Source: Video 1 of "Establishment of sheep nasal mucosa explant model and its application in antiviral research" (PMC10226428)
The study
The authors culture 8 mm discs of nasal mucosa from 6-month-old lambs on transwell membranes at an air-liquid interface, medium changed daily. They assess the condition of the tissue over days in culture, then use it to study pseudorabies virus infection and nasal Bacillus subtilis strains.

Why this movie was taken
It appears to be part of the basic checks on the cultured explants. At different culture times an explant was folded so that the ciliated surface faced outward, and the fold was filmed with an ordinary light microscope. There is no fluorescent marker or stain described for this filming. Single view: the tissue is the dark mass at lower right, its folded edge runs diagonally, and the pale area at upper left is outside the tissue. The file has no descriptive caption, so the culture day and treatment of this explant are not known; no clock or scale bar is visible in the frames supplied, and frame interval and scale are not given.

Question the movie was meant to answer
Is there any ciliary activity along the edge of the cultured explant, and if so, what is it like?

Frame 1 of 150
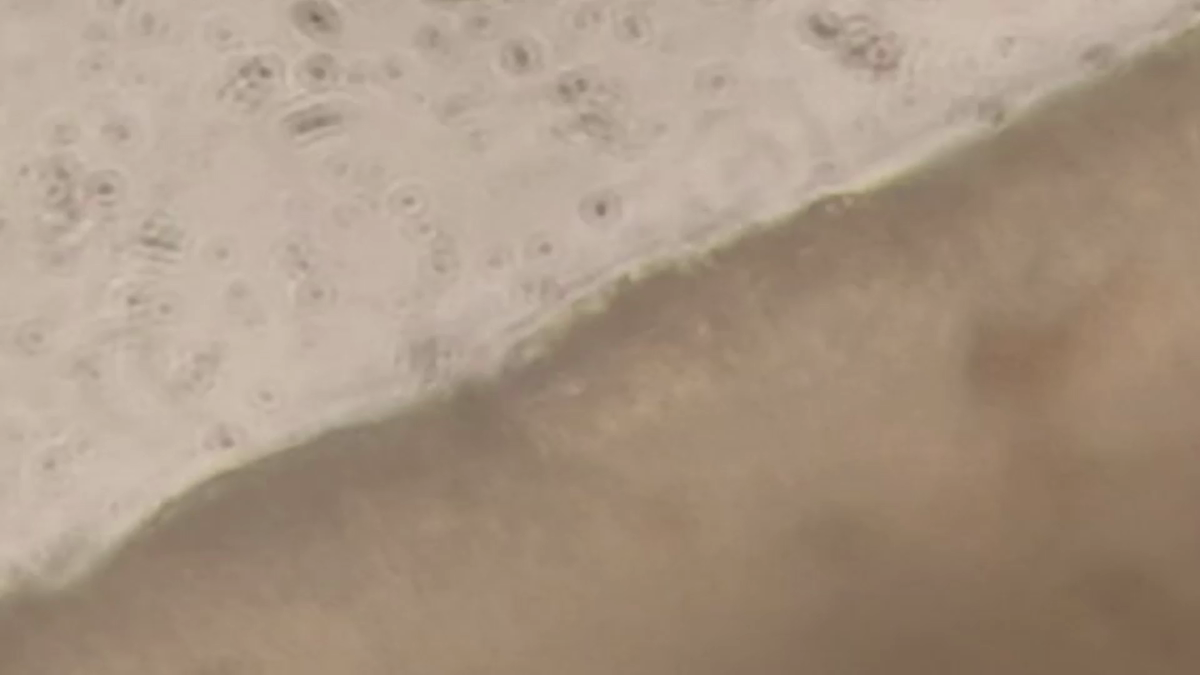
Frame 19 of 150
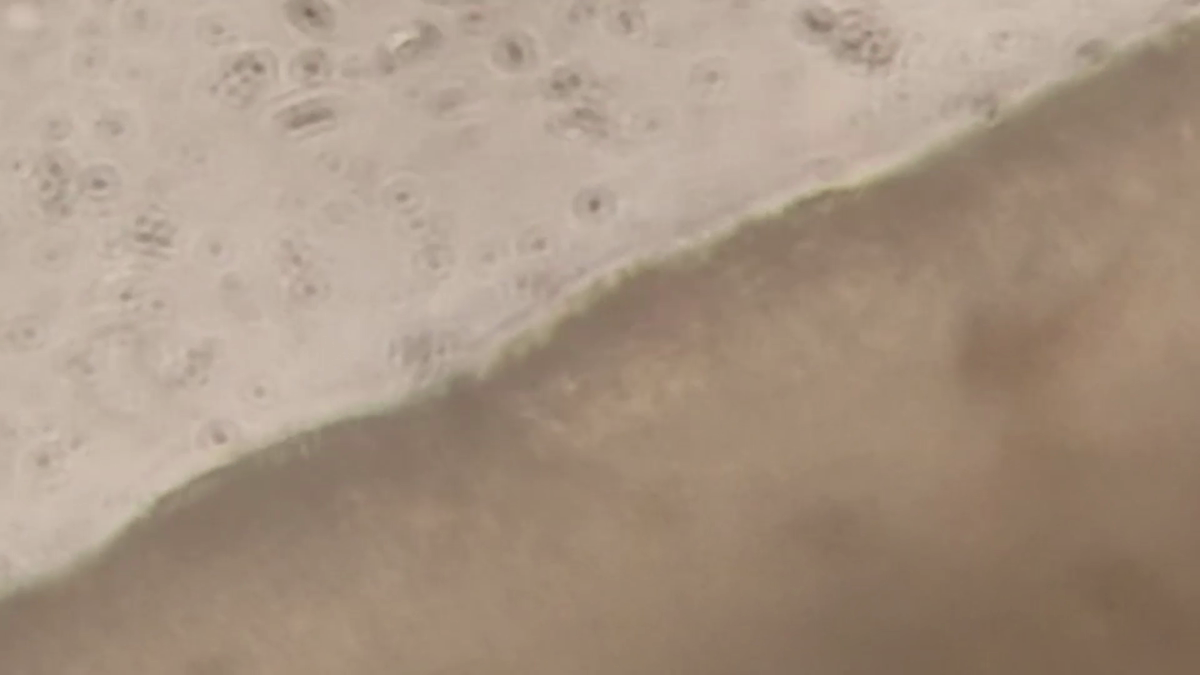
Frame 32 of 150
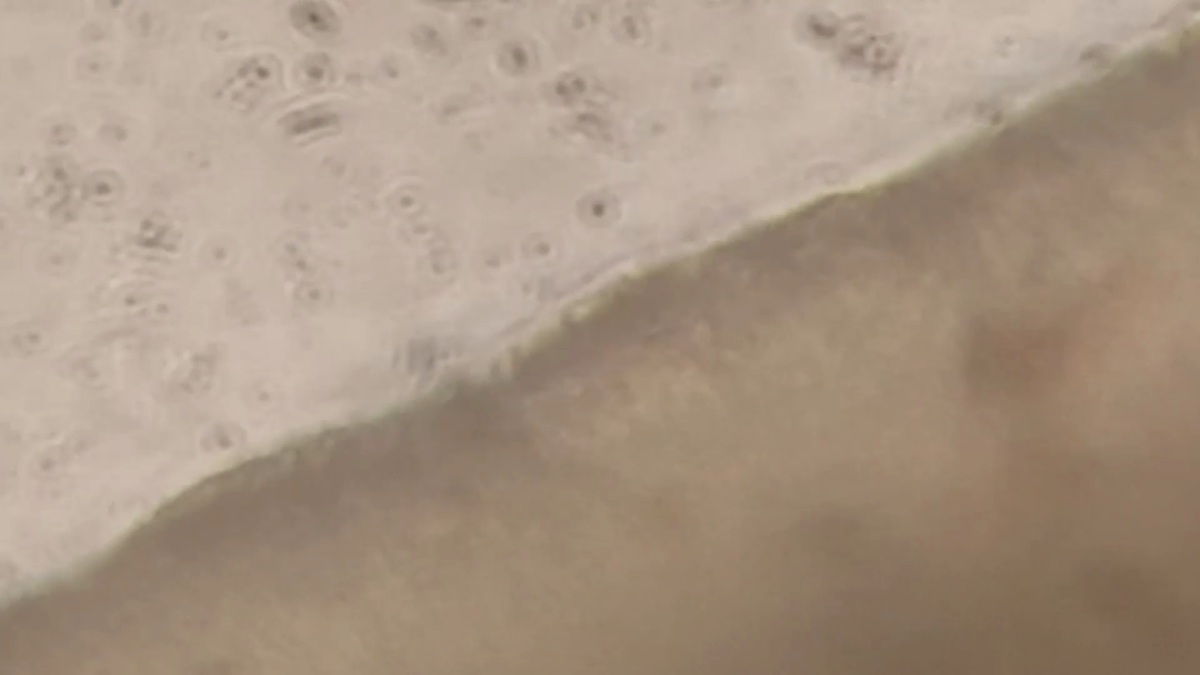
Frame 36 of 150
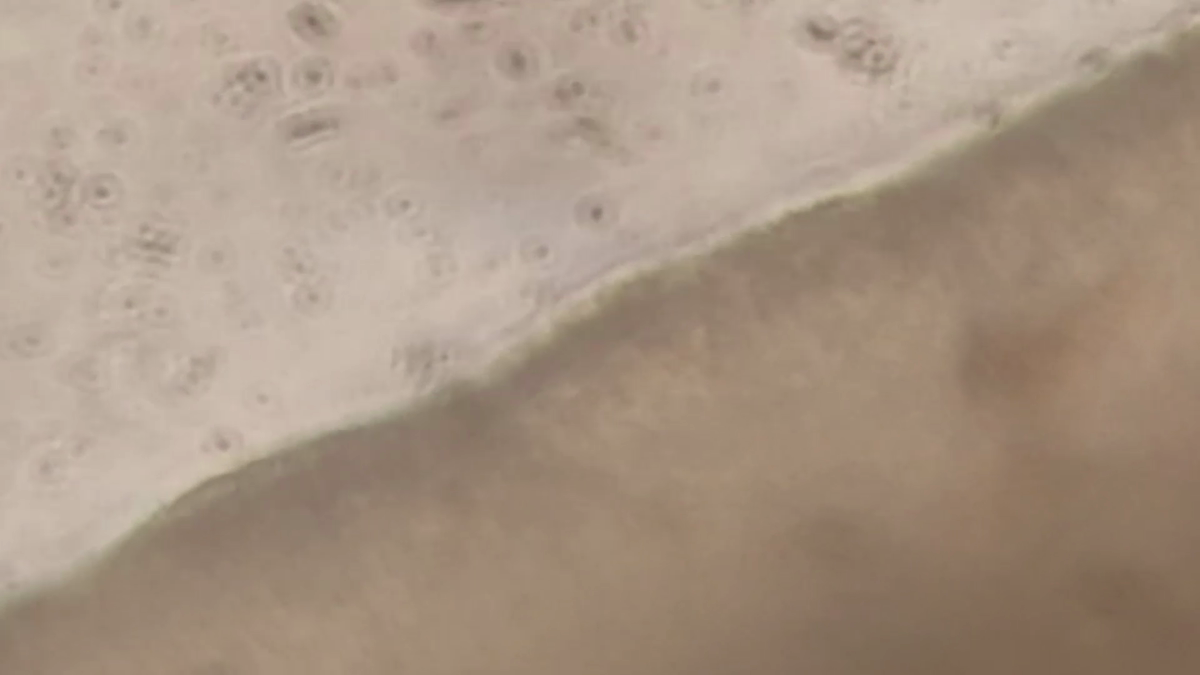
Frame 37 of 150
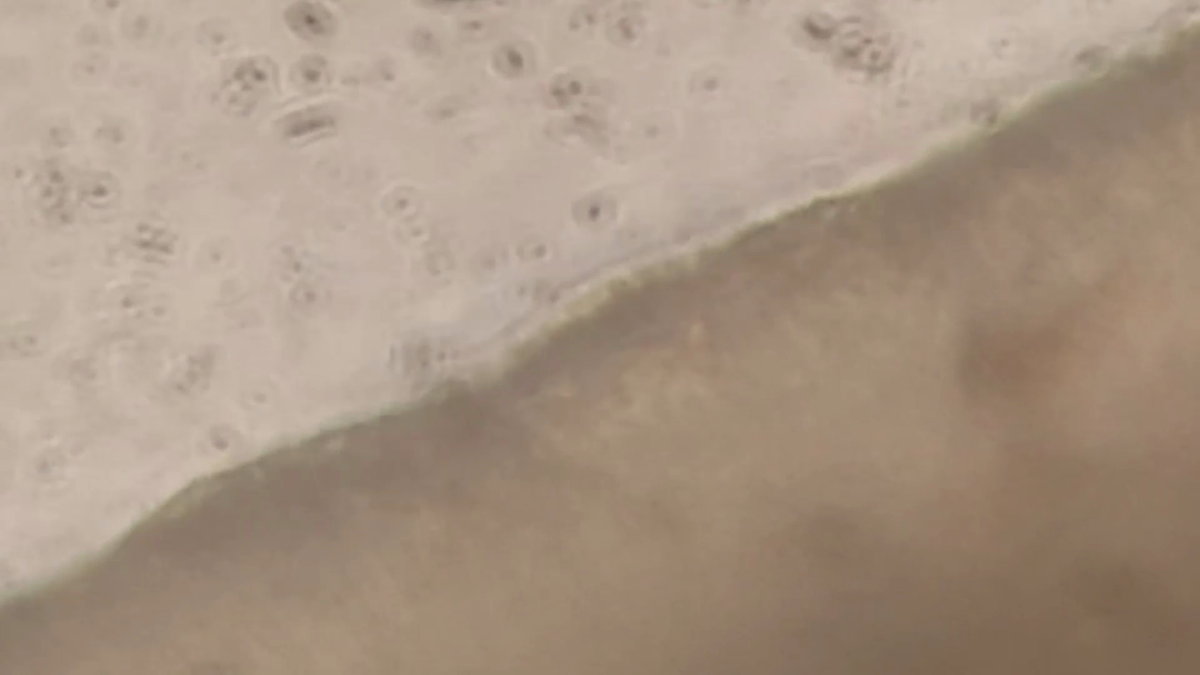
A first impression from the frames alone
Ciliary ripple runs against the fluid current, and the frame rate decides whether that is real. Seen in frames: the toothed fringe moves toward the anchored clump in about 86% of steps, while every trackable floating body moves the opposite way. Local patches tend to return every 4-5 frames. Established: a wave running against transport is antiplectic; the sheep trachea study cited in the notes (PMC8827335) found 10-15 beats per second, with waves running with transport. Inference by arithmetic: if sampling reversed the wave, the first reversed true rate would be 0.75-0.80 of the frame rate. At 30 frames per second that is about 22-24 beats per second, above the tracheal range, so reversal would be unlikely. At 15 frames per second it is about 11-12, within that range, so reversal would be quite plausible. The acquisition frame rate is therefore the key missing fact.

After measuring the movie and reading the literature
Ciliary ripple appears to run against the current
In three of six films of cultured sheep nose lining, the ripple of beating cilia appears to travel one way while debris in the fluid drifts the other; this is probably the classic backward-running wave of airway cilia, but the filming rate is too slow and too poorly documented to rule out a stroboscope-like reversal.

Airway cilia beat slightly out of step with their neighbours, so a wave runs over the surface. The first reader saw the toothed fringe of a folded sheep nasal explant stepping one way while bodies beside it drifted the other, and warned that slow sampling could reverse the wave. The tests that would settle this, reading the true acquisition rate or filming at high speed with beads, cannot be run on these files.

The observation holds. After registration, a kymograph along the fold shows tilted bands of one sign and debris tracks of the other. On the middle fringe 127 of 147 steps go toward the clump, 86%, as claimed. Three-quarters of the travelling power in the beat band goes that way, against 0.50 +- 0.04 for shuffled frames, and regressing out camera shake changes nothing. The ripple repeats about every four frames at about 10 px per frame; bodies go the opposite way at 20-28 px per frame in 8 of 8 lanes. It is patchy: 4 of 8 windows along the whole fold pass 3 sd.

It is not universal. Of five other movies, Video 5 repeats it strongly (7 of 7 windows) and Video 2 more weakly (2 of 7). Videos 3, 8 and 11 show no consistent direction: Video 3 changes sign between frequency bands, and Video 11 leans with the current. Their beat power crowds the sampling limit, where apparent direction can flip. The current is rightward in all six.

The interpretation is only partly settled. A simulated with-current wave at 0.763 cycles per frame reads the same as an against-current wave at 0.237, so the pixels alone cannot decide. The paper's passages give no rate, and no lamp flicker served as a clock. Indirect hints favour about 30 frames per second: sparse padded frames, and camera shake near 0.25 cycles per frame, plausible as hand tremor (inference). At that rate the direct reading is 6-7.5 beats per second, whereas reversal needs 22-24, well above the 13.7 Hz median for sheep trachea at 30 C. I put a real against-current wave at about 60%, reversal at about 30%, and oblique viewing or a current driven elsewhere at about 10%.

Even if real, it would be ordinary: the backward-running wave is the generally accepted airway picture. The remaining interest is that sheep trachea under native mucus reportedly does the opposite. Why the nose might differ is untested; the explants are folded, and culture day is unknown. The paper itself reports only high-speed vibration.

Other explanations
1. Temporal aliasing of a wave running with the current: about 30%. A synthetic right-going wave at 0.763 cycles/frame reads as leftward at 0.237 (share 0.964), identical to a true left-going wave at 0.237. For: undersampling is real in Videos 3, 8 and 11; Video 11 leans with the current; sheep trachea waves reportedly run with transport. Against: needs about 22-24 beats/s at 30 frames/s, or an undocumented rate near 15. Mouse airway at 37 C averages 19.2 +- 7.2 Hz, so high rates are not impossible.
2. Oblique wave seen edge-on, or a bulk current not driven by the local cilia: about 10% as the main explanation. For: the fold angle is arbitrary, bodies move right at 20-22 px/frame even 160-240 px from the edge, and all 6 movies flow right. Untested.
3. Camera-shake or registration artefact: under 1%. Regressing out shake leaves Video 1 at 0.746 to 0.739 and shuffling abolishes the bias; Video 5, whose shake and ripple frequencies overlap, also survives regression.
4. False step matching by picking the wrong tooth: under 2%. Mean correlation peaks near -12 px (0.29) and is negative from 0 to +18 px. This is separate from temporal aliasing.

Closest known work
Nearest: PMC8827335 (opened): excised trachea of six species including sheep, by reflection mainly at 500 Hz at 30 C; sheep CBF median 13.7 Hz, wavelength 58 um, waves with mucus transport. Same: wave and transport directions compared in sheep airway. Differs: trachea, not nose; unwashed mucus surface, not a submerged fold; high-speed; opposite relation. It states that antiplectic/antilaeoplectic is the generally accepted picture. Left as new: only the possible wave sign in sheep nasal explants, unproven here.
PMC9178357 (opened): airway CBF was significantly impaired in 30 fps movies; sampling should be 3-4 times CBF. Same: the undersampling hazard. Differs: mouse, beat rate only.
PMC11444503 (opened): metachrony in human bronchus and ferret trachea at 100 fps; passages read do not settle wave sign.
PMC11048255 (opened): review defining antiplectic and symplectic; cites Sanderson and Sleigh 1981 on rabbit trachea, not opened.
PMC5510807 (seen in search only): bead flow over human nasal cilia in water by high-speed video.

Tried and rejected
A mains-flicker clock: row-mean spectra showed no clear flicker line in any of 6 movies. Camera shake as source of the ripple: regressed out in all 6 movies; the bias survives in Videos 1, 2 and 5. Without shake regression, broad-band counts were 7 of 15, 4 of 13 and 5 of 14 windows in Videos 1, 2 and 5, and 1 of 14 with the current in Video 11. A universal against-current ripple: rejected, 3 of 6 movies do not show it. Rolling shutter: judged too small by arithmetic, not tested. The traced edge is imperfect over folds in Videos 5 and 8. The first 15 frames of Video 11 were dropped for large jumps. One registration run crashed and another gave no output; replaced by a check.

